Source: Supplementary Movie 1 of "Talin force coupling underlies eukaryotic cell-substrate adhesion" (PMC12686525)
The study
Talin is an adapter protein of focal adhesions, the sites where animal cells attach to the substrate through integrins. The authors compare mammalian talin-1 with talins of the amoeba Dictyostelium discoideum, partly by expressing talin-1, or chimeras with a talin-1 head and an amoeboid rod, in fibroblasts lacking talin-1 and talin-2.

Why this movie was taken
It is the control for Movies 2 and 3, which show the two chimeras. The cells are Tln1/2-/- fibroblasts re-expressing fluorescently tagged human talin-1 (green; the exact tag is not stated for this movie, but the talin-1 tension sensor carries YPet and mCherry). Live fibroblasts were imaged by confocal microscopy at 37 °C on fibronectin-coated glass. There is a single panel, after an opening text card. A clock is printed top left, apparently h:min:s, and reads 02:29:00 in the last frame; the frame interval is not stated. Scale bar 10 µm.

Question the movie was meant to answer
How do the talin-1-labelled focal adhesions behave over time in a control cell?

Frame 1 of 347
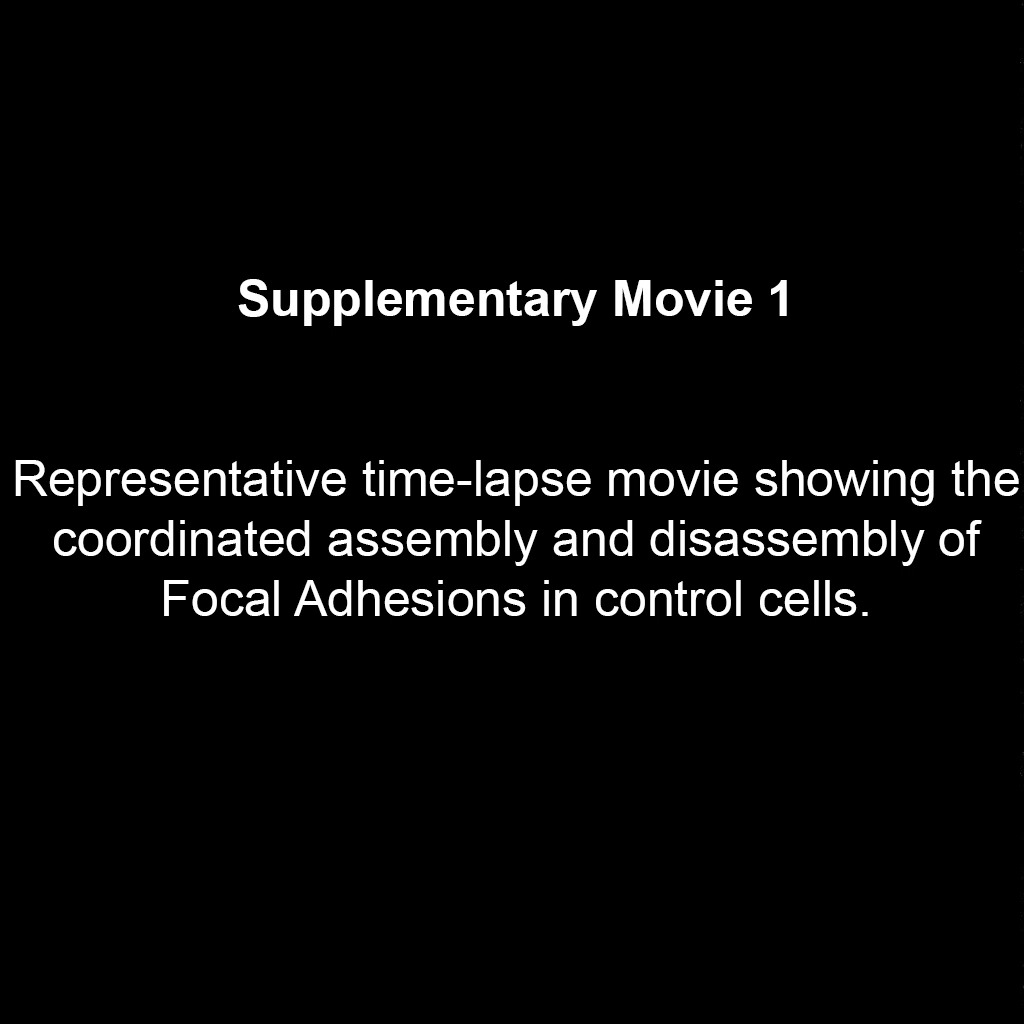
The system is a fibroblast gripping fibronectin through focal adhesions. Integrins span the membrane and bind fibronectin outside; inside, talin's head binds the β-integrin tail and helps activate it, while its long rod binds actin. From other work, actomyosin pulling on the rod unfolds some of its helical bundles, exposing vinculin sites that reinforce the link. In migrating fibroblasts, small adhesions typically form beneath the advancing lamellipodium; some mature into elongated plaques aligned with stress fibres, and others dissolve as the edge moves on. Disassembly matters as much as assembly, because a cell that cannot release its adhesions cannot move on.

These fibroblasts lack both endogenous talins, so the re-expressed, tagged human talin-1 is their only talin and also the reporter. Its signal will show where talin accumulates, though brightness alone does not measure tension or integrin activation. The movie sets the normal pattern of adhesion turnover against which chimeras with an amoeboid rod can be judged.

No cell is visible yet: the opening card announces "coordinated assembly and disassembly" of focal adhesions in control cells. That is the authors' conclusion, still to be tested against the coming frames, and the cell's starting shape, polarity and adhesion pattern remain unknown.

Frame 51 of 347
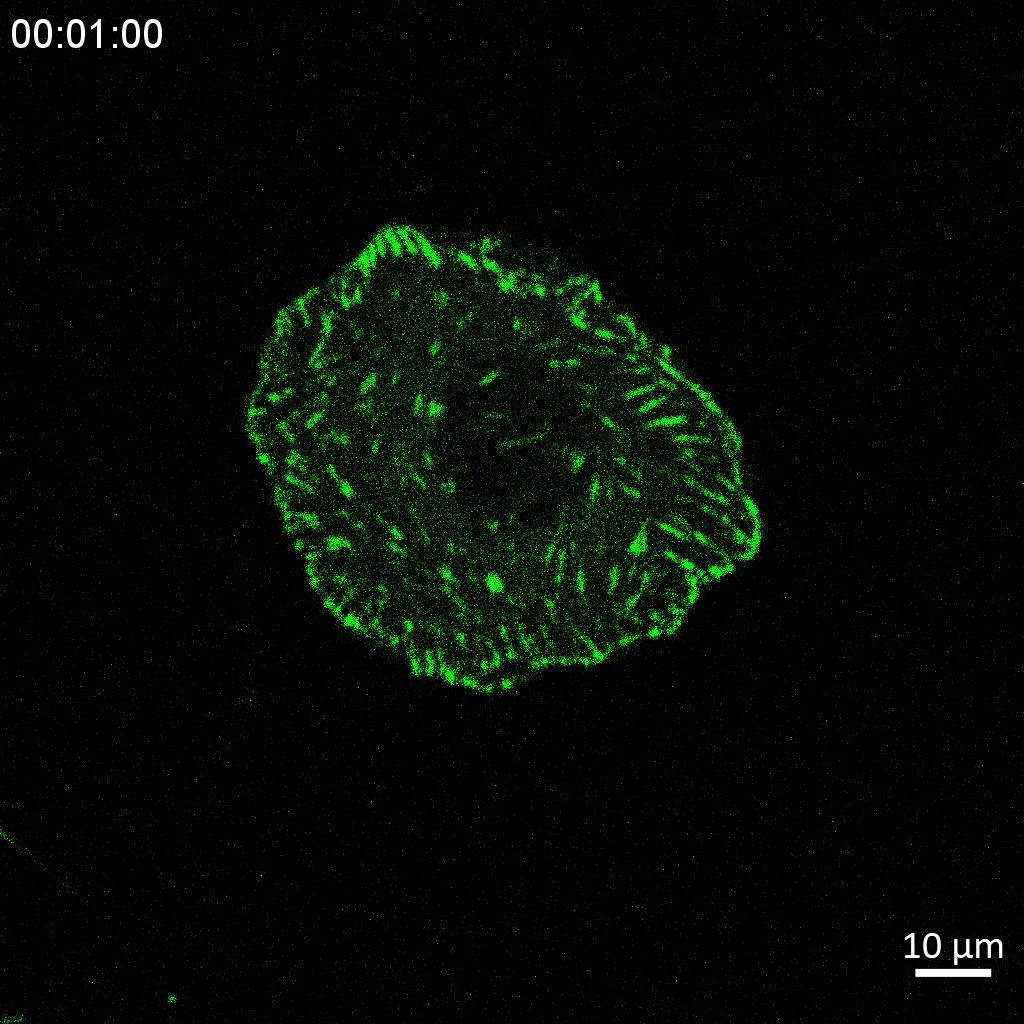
The fibroblast is already well spread, about 60–70 µm across, and grips fibronectin around its whole perimeter, so re-expressed talin-1 alone supports integrin adhesion here. Its outline is roughly round and adhesions ring every side, so it has no obvious front or rear yet; probably it is still spreading or has not polarised.

Talin-1 occupies two peripheral populations: a thin, beaded rim at the membrane edge, probably young adhesions or talin recruited to protruding membrane, and behind it plaques up to several micrometres long. Many of these plaques point radially, especially along the flank bearing a small lobe, as expected if actomyosin pulls them inward, although actin is not labelled. Shorter, scattered plaques beneath the cell body could be older adhesions left behind as the edge advanced, or adhesions formed in place. The diffuse talin pool is lowest at the centre, probably where the nucleus excludes it.

This is the starting pattern, at one minute on the clock; assembly and disassembly cannot yet be judged.

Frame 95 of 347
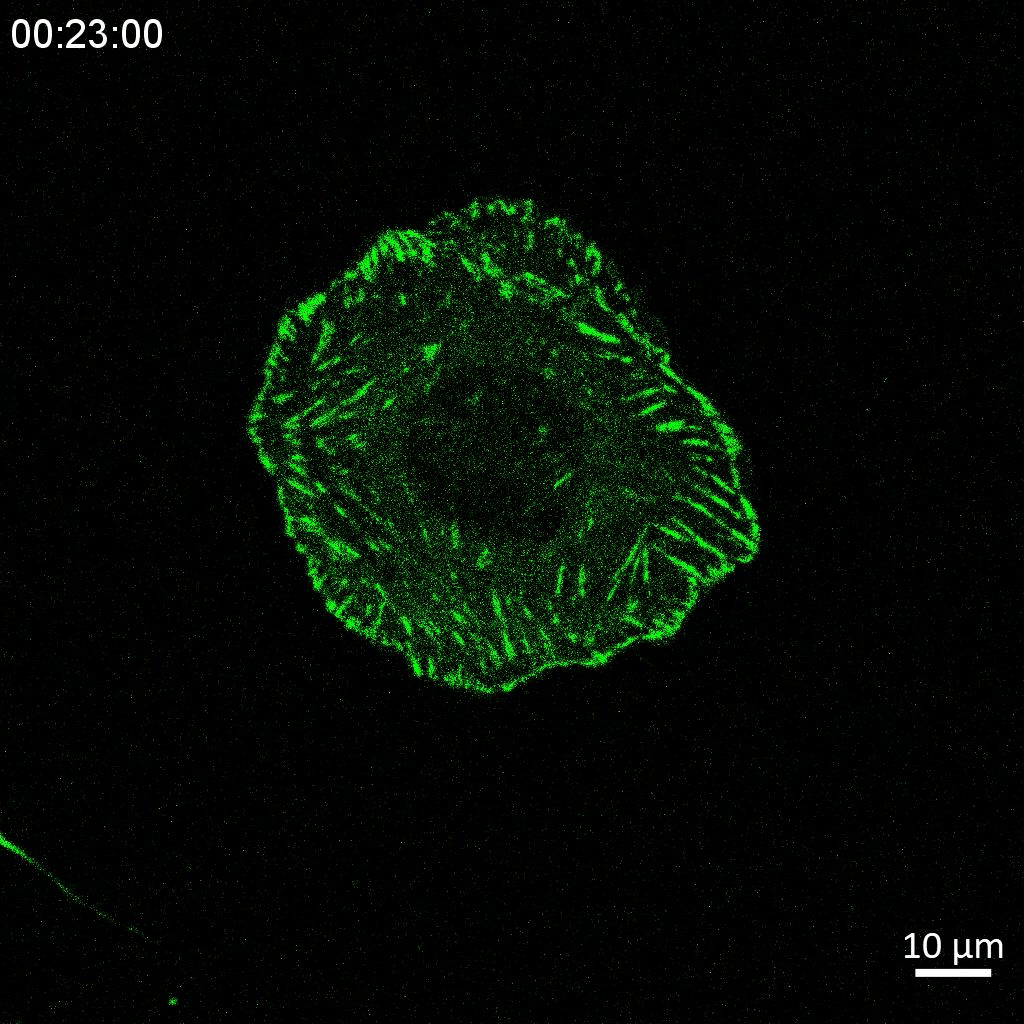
The fibroblast now builds adhesions in one sector while dissolving them beneath its body. Between the clustered plaques at one corner and the neighbouring flank, a lamellipodium-like lobe advances roughly 6 µm, mostly by 12 minutes. It carries faint, diffuse talin-1 at first, then small spots, and by 23 minutes a beaded rim. Membrane therefore extends before much talin-1 gathers there, probably because actin polymerisation pushes the edge out and integrins then engage fresh fibronectin. The former edge persists as an inner arc of adhesions.

Meanwhile the plaque area deep under the cell, more than 20 µm from the edge, falls by about half, while plaques in the outer 10 µm gain about 15% in area and stay sharp. Real disassembly at the centre is the likelier reading, but the diffuse talin-1 signal also rises by about a quarter, so a slightly higher optical section could add to the loss. Flank plaques elongate radially, and one wedge-shaped plaque resolves into a fan of thin streaks, consistent with actomyosin pulling and remodelling, though force is not measured.

Both assembly and disassembly are now visible, but the other margins barely move: this is local protrusion, not yet migration.

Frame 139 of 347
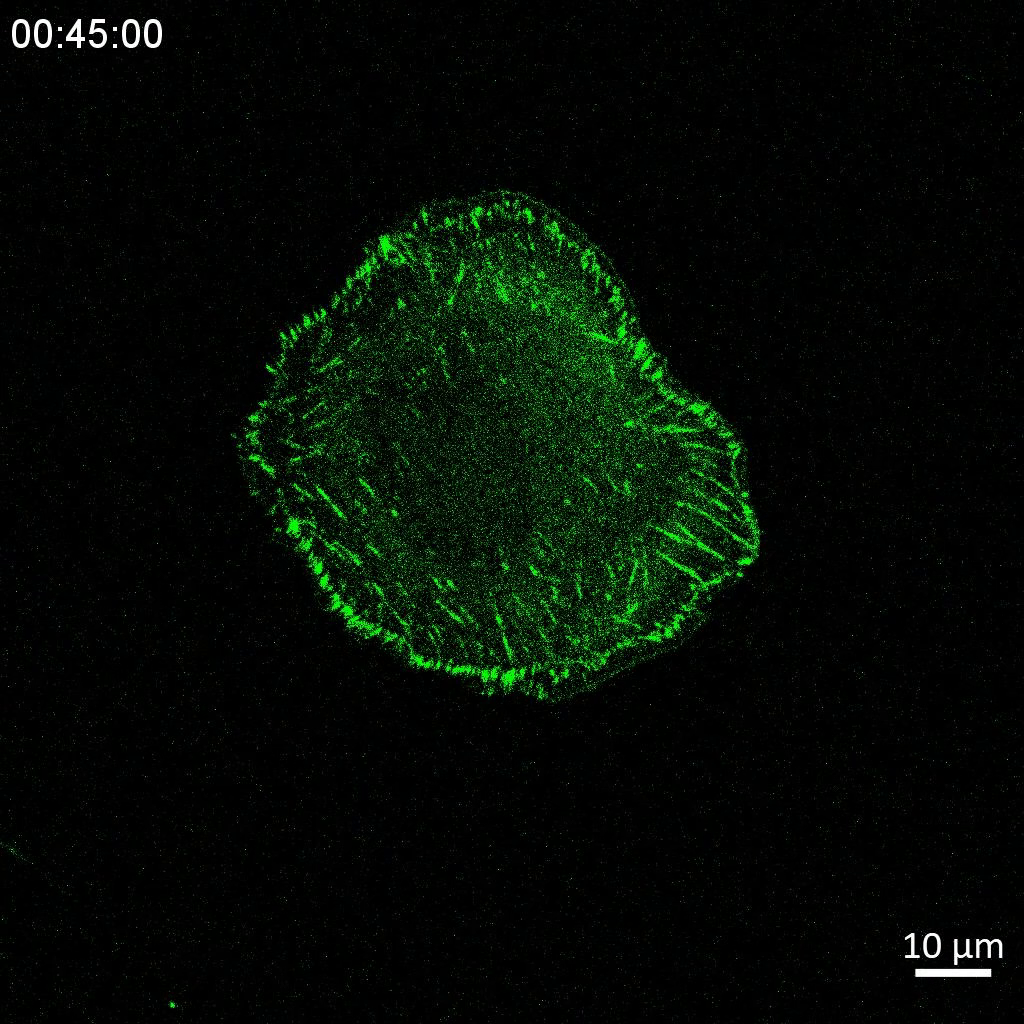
The fibroblast is replacing its adhesions without travelling: it strengthens those at the margin and dismantles those further in. The inner arc marking the lobe's former edge breaks up and is mostly gone by 34 minutes, so adhesions stranded behind a protrusion are cleared within tens of minutes. The thick cluster beside the lobe and the long plaques on the opposite flank also shrink.

Meanwhile, the thin beaded rim becomes a row of short, discrete plaques, most clearly between 37 and 45 minutes. Many point radially, probably because young adhesions are gathering talin-1 and coupling to contractile actin. From about 34 minutes a faint veil comes and goes beyond this row, reaching about 3–4 µm at the lower margin by 45, so membrane is testing new ground past the anchored edge before adhesions secure it.

The lateral corner keeps its long plaques, so turnover differs by region. Beside it the margin becomes concave, perhaps as tension pulls inward between two anchored sectors. The talin-poor central zone, probably the nucleus, moves about 8 µm toward the flank opposite that corner by 41 minutes, then blurs as diffuse signal rises there, so some late central loss could reflect focus.

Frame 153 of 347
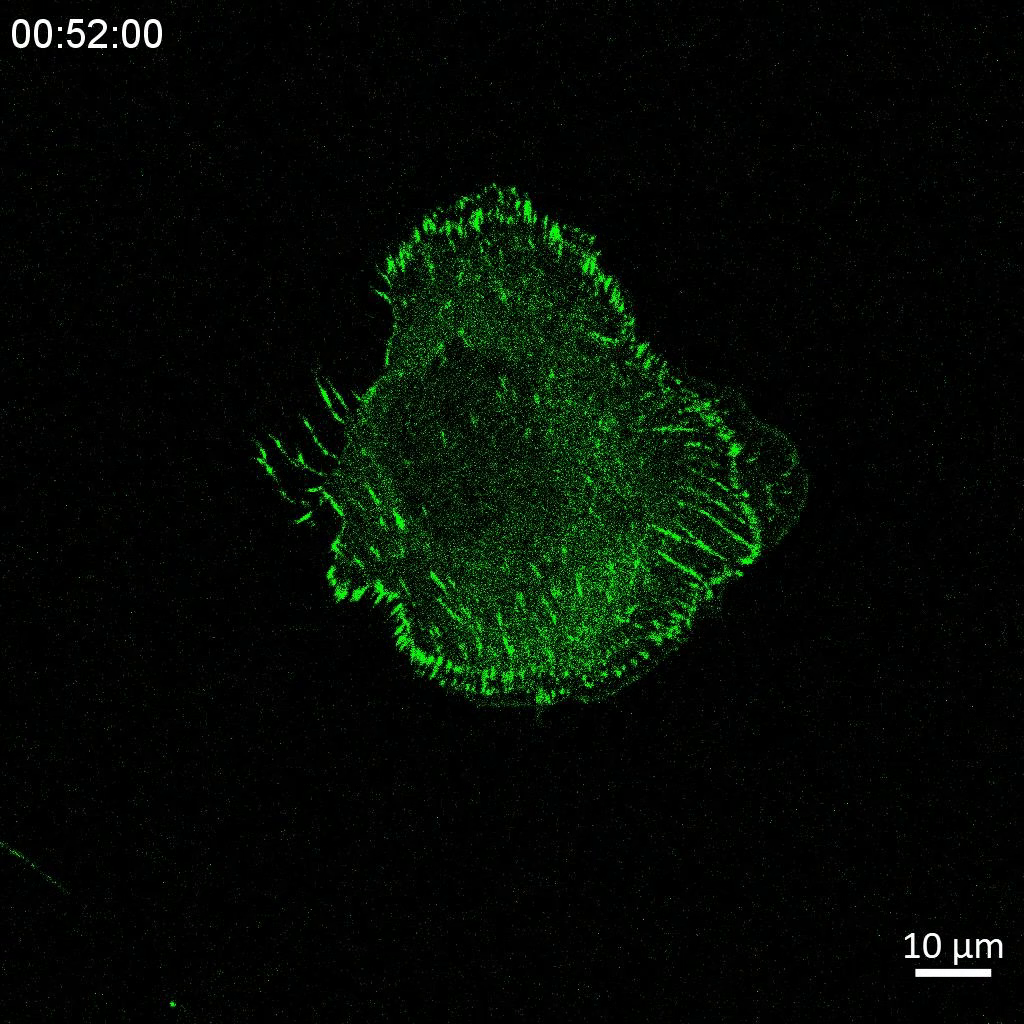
The fibroblast breaks its symmetry: one flank retracts while the opposite side protrudes. The retracting margin first hollows beside the upper lobe, around 46–48 minutes, then withdraws up to about 12 µm by 52 minutes. Its talin-1 plaques do not withdraw with it. Many stay near the old edge as thin streaks outside the cell body, probably on retraction fibres, although no membrane marker confirms this. Here contraction has apparently outpaced adhesion release, and talin-1 remains at the gripped sites while the cytoplasm pulls back. The lower part of this flank recedes too, leaving a plaque-tipped spur. The talin-poor zone, probably the nucleus, moves about 5 µm away from the retracting flank.

Opposite, a lamellipodium-like lobe, only hinted at by 49 minutes, reaches about 8 µm beyond the long-plaque corner by 52. It carries faint talin-1 and a few short arcs, again suggesting that membrane leads and adhesion follows. Retraction precedes this corner's protrusion by about three minutes, so loss of one side may help set the front. The timing cannot prove it, and the lower margin already carried its veil before the retraction began. Whether this polarity becomes migration remains open.

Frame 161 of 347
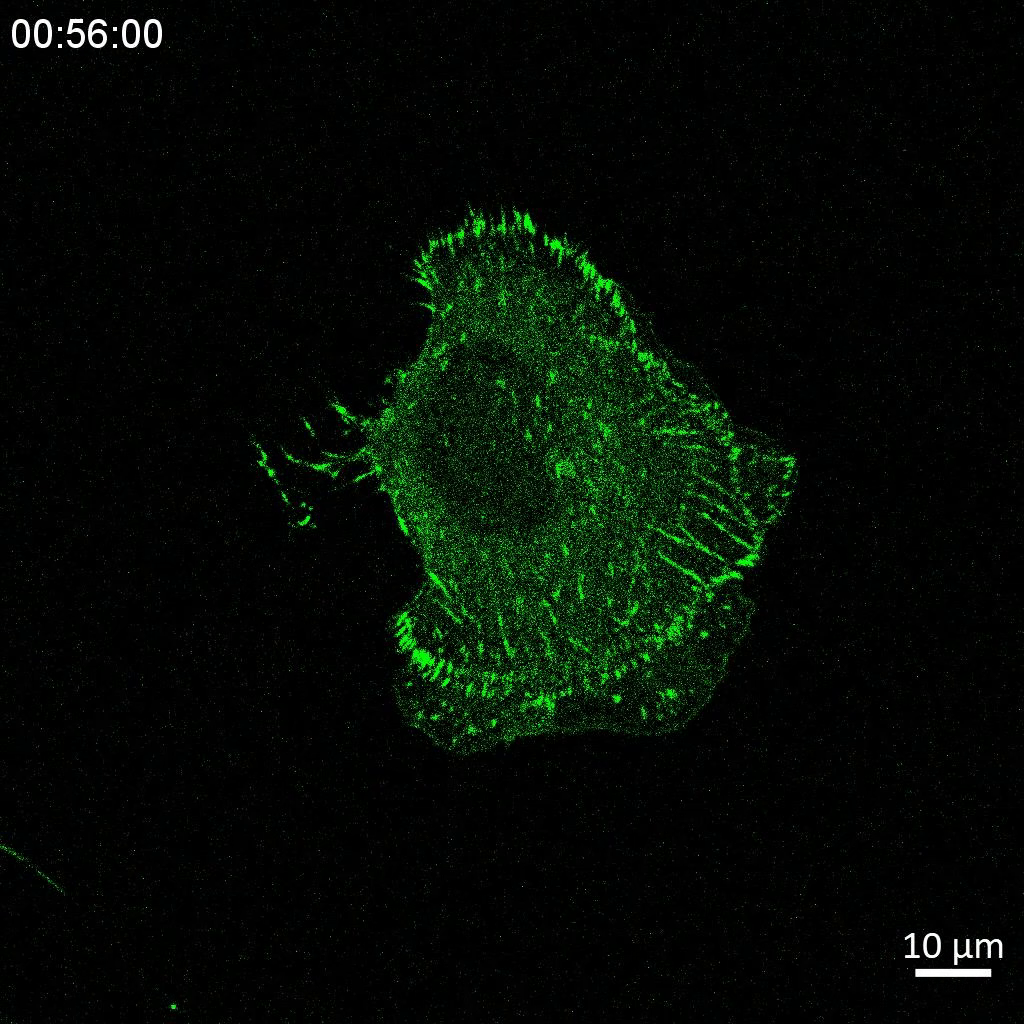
The fibroblast shifts its main protrusion to the broad margin between the retracting spur and the long-plaque corner, so the front is less settled than the corner lobe suggested. The thin veil there grows into a lamellipodium-like sheet, advancing about 8 µm in four minutes. It starts nearly free of talin-1 plaques; spots appear by 55 minutes and multiply by 56, while the row at the old edge stays in place. Actin polymerisation probably drives the sheet, with nascent adhesions following.

The corner lobe stops advancing, narrows and gains talin-1 plaques at its tip, consistent with a stalled edge that is anchoring.

Across the cell, the spur collapses between 54 and 55 minutes and its plaques vanish with it, so release can be fast. Higher on that flank, streaks persist outside the body although some thin out. The outermost ones resolve into a row of separate talin-1 dots at the cell's old edge by 55–56 minutes, probably as retraction fibres break or empty around sites still gripping fibronectin. The upper lobe also withdraws about 3 µm. Adhesion release therefore differs between neighbouring sites, perhaps with local tension or integrin–talin turnover, neither measured here.

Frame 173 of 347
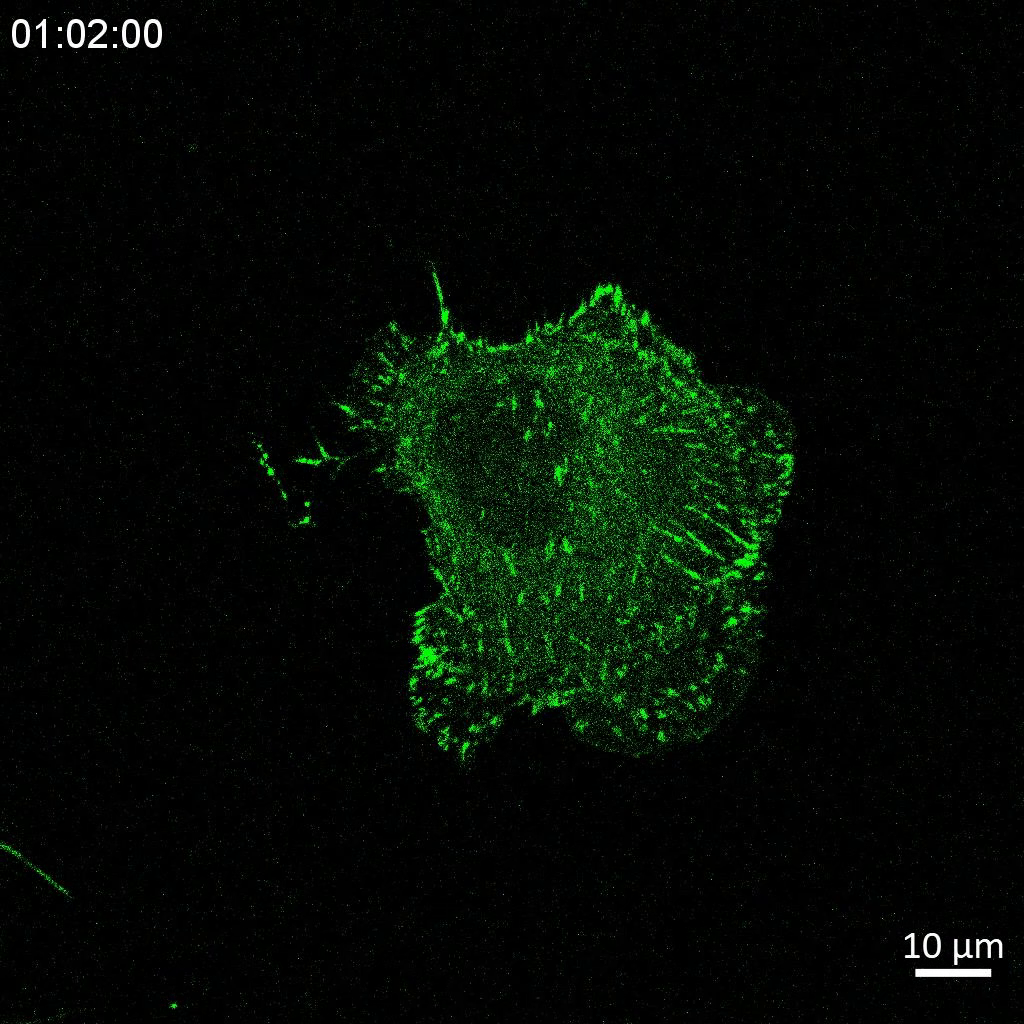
The fibroblast now pulls in its upper lobe, its deepest retraction so far. It starts slowly, then speeds up after 58 minutes to about 3 µm per minute, drawing the margin in by about 15 µm overall. This time most talin-1 does not stay behind: a row of plaques marks the edge throughout, so adhesions either slide inward under tension or dissolve and reassemble, which these frames cannot separate. A single streak about 7–8 µm long stays outside, probably on a retraction fibre. The margin ends concave between anchored points.

Meanwhile the flank that withdrew earlier protrudes again. Between 58 and 60 minutes a small lobe grows beside the old streaks and gains short, mostly radial plaques, so that flank is not a fixed rear.

On the opposite side, new membrane fills in above the long-plaque corner and gathers talin-1 spots, while that corner's plaques persist. The lower sheet splits into two lobes: its middle recedes a few micrometres, the spots in both lobes grow into short plaques, and the old-edge row breaks up. Polarity remains unsettled.

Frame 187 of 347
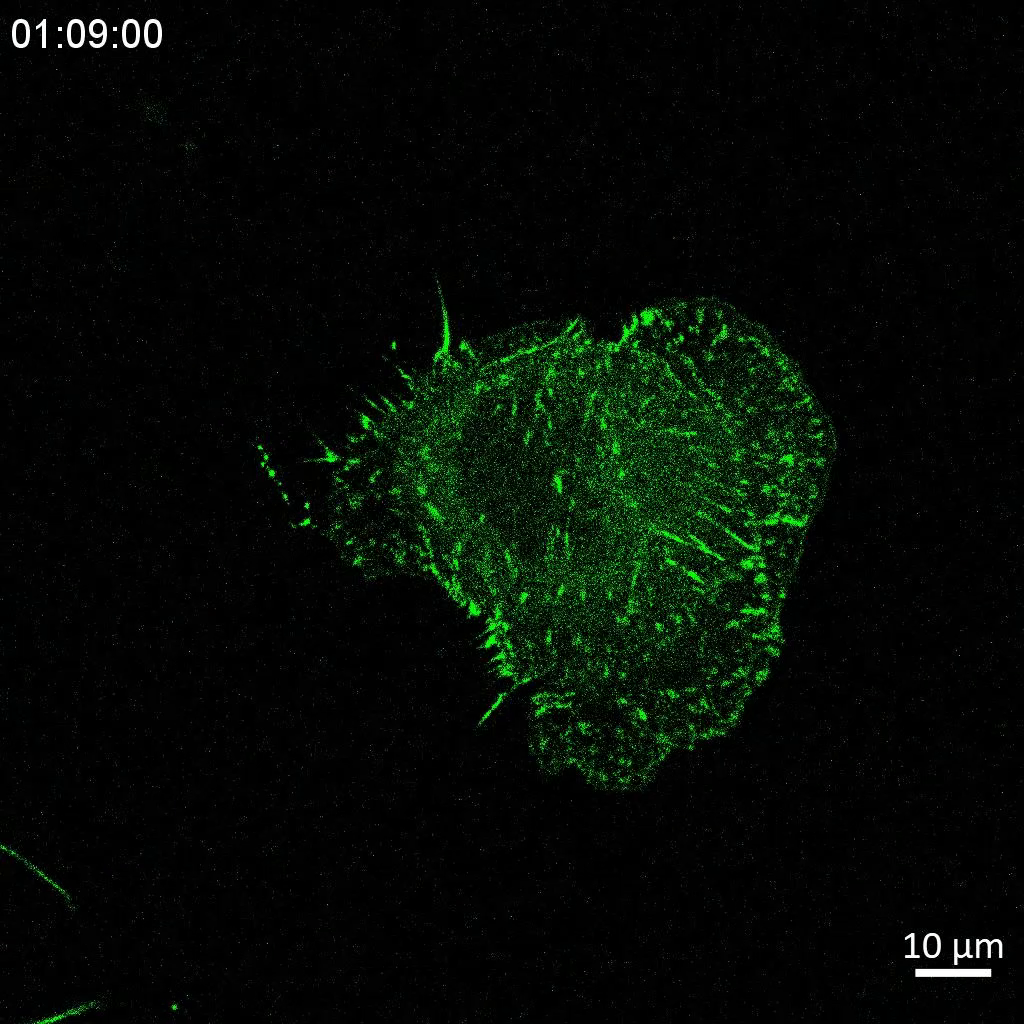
The fibroblast now concentrates protrusion on the flank above the long-plaque corner while dismantling its smaller lower lobe. Between 62 and 66 minutes, a lamellipodium-like sheet advances up to about 8–10 µm, joining the upper corner and side lobe into one broad front. Its outer membrane starts almost free of talin-1, then fills with spots and short plaques within minutes, again probably nascent adhesions following actin-driven extension. Behind it, several long plaques stay in place, so the front passes over them without immediate disassembly.

The lower lobe narrows from about 65 minutes and collapses by 68–69, as its margin moves in by roughly 10 µm. Most of its plaques disappear, while new or displaced ones line the taut concave edge; one streak stays outside, probably on a retraction fibre.

Two earlier retractions reverse: membrane expands below the old side streaks, and by 68–69 minutes a thin veil refills the upper concavity, stranding the former edge as an inner line of talin-1. The broad front is the clearest so far, but with protrusion on opposing sides the cell is still not migrating persistently.

